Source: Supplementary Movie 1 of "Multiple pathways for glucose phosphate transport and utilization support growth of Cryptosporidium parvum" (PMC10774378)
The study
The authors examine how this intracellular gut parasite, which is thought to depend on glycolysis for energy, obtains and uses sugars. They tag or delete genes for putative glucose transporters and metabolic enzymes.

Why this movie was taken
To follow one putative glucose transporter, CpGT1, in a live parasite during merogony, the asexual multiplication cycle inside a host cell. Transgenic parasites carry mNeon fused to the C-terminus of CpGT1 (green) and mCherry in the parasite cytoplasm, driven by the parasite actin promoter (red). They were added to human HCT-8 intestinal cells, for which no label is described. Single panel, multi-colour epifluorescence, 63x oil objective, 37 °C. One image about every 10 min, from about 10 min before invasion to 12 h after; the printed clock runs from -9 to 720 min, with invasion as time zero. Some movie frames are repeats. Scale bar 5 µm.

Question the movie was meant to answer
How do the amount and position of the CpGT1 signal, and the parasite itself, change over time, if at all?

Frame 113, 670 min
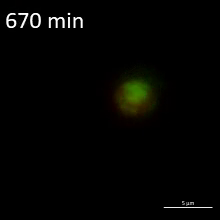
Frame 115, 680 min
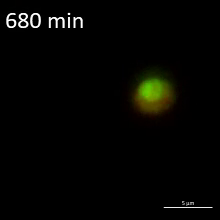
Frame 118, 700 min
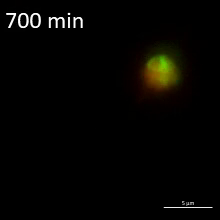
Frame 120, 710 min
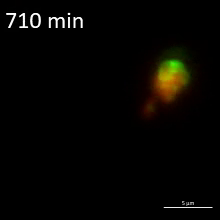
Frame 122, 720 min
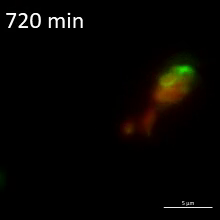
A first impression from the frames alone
The bulk of CpGT1 stays with the parent, and probable merozoites leave from the opposite end almost without it. At 710-720 min the brightest CpGT1 is a compact cap that stays on the parent, while two small mCherry-rich bodies lie beyond the opposite end with only a faint CpGT1 focus each. The transporter pool built over about 9 h therefore seems to be largely discarded rather than shared out. In other work tagged CpGT1 lies on the feeder-organelle membrane, so the cap may be that membrane left with the residual body. Inference: each infection must rebuild its sugar-import surface, creating an early window in which the parasite depends on stored amylopectin. This matches the low CpGT1 seen here for the first 150 min.

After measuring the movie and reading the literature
Sugar-transporter patch stays behind as offspring leave
In the one parasite filmed, the brightest patch of tagged sugar transporter stays at one end as the first daughters come out of the other, as the source paper already states, but the movie ends too early to show how much the daughters carry away.

What cannot be tested comes first. There is one cell and one egress event, with two independent images after the first body emerges. The movie ends before egress is complete, and there is no host or feeder marker. So it cannot show how transporter is finally shared, nor why.

What is seen is real. Cryptosporidium feeds through a folded membrane, the feeder organelle, at its contact with the host cell. At 720 min the brightest CpGT1 forms a cap at one end, and two red bodies lie beyond the opposite end, the farther one 8.6 um away. Green/red is 4.2 in the cap, 0.41 and 0.23 in the bodies. Outlying material has 28% of the red signal but 7% of the green.

Several measurements go against the first reader's stronger words. The cap holds about 23% of the green by colour, or 36-54% by position; by colour, about 70% is still in the meront body, where merozoites may wait. Projecting to eight merozoites, 14-28% of the green could leave. Only one of two bodies has a green focus. The background is clipped to zero, which hides faint green, and red rises about five-fold in the last 90-100 min while green does not, so ratios and fractions are rough. 'Most stays in this cell' is likely at about 60%; 'largely discarded' is not shown.

The best explanation is feeder membrane left on the host cell, about 80%. The source paper says this, and Fig. 2b shows the same cell. Its rebuttal adds that merozoites separate from residual cytoplasm joined to the feeder organelle. Low early CpGT1 is plotted for 15 parasites, and electron micrographs show feeder membrane being rebuilt within about 4 h. The nearest other paper opened, a 2026 preprint, places GT1 at the feeder and derives that membrane from the invader's rhoptry.

The proposed dependence on stored amylopectin soon after invasion is untested. The nearest experiment points the other way: loss of glucan phosphorylase has no significant effect at 24 h and a strong effect at 48 h, and the authors suggest host sugar first, stores later. CpGT1 itself is dispensable.

Only two small things remain beyond the paper: a rough split of signal in one cell, and a focus in one released body that resembles the sporozoite's. Whether that focus seeds the next feeder is a guess. Confocal stacks of many complete egress events with feeder and rhoptry markers would decide. Interest is low because the core is already published.

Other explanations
1) Movie stops too early: much of the remaining green leaves with unreleased merozoites. For: about 70% of green is in the meront body, with arcs. Against: body red is high and its green/red is 0.72 against 4.2 at the cap; released bodies are lower still. About 30-40% that it overturns 'most stays'.
2) Focus, clipping or display scaling sets the fractions. For: widefield, zero-clipped background, focus jump, red rising about 5-fold late. Against: cap-to-round-body contrast in green/red is about 10-fold within one image. Fractions about 50% likely to be materially off; pattern about 10%.
3) Red bleed or soluble mNeon makes the green in released bodies. For: the elongated body's green follows its red (flat ratio 0.24-0.19). Against, for the round body: its green is narrower than its red (0.54 to 0.08). About 50% for the elongated body, about 15% for the round one.
4) Bodies are debris or an abnormal rupture, not merozoites. For: one cell, no nuclear label. Against: mCherry-filled, at 12 h, near the 12.57 h mean egress of 380 meronts. About 10%.

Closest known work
Nearest: PMC10774378 (source, opened in passages): same cell, same conclusion that the CpGT1-labelled feeder organelle stays with the host cell. Left as new: only a rough split of signal in one cell and a focus in one released body.
PMC13419397 (2026 preprint, passages opened): GT1 co-localises with CpARO at the feeder; the feeder membrane is said to derive from the invader's rhoptry. Passages read do not treat what remains after egress.
PMC9015140 (passages opened): 380 meronts, egress at 12.57 h; passages returned do not discuss the feeder.
PMC13241007 (passages opened): in meronts DG8 is mostly in new merozoite granules with a fraction at the interface; different protein, tissue sections.
PMC8303630 (passages opened): review of the feeder organelle; nothing on CpGT1 in the passages read.
PMC12562021 (egress protease): tried, not available, not read.

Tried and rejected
Checked: saturation (0 saturated green pixels in frames 118-122); repeats; three cut positions, several cap definitions; red bleed 0-0.15; cap angle; radial profiles of released bodies with the sporozoite's bright end as positive and rear as negative case; channel offset (red and green centres of the round body within 1.0 px).
Rejected: 'each' released body has a focus (1 of 2); the cap as a secure majority of CpGT1 (23-54% by definition); the amylopectin window as an inference from this movie.
Could not be run: complete egress, z-stacks, host or feeder marker, a second cell, glucose withdrawal.
Searches on feeder leftovers, interface, egress and amylopectin found no other paper measuring transporter split at egress; older electron microscopy was not reached, so this is not proof of absence.

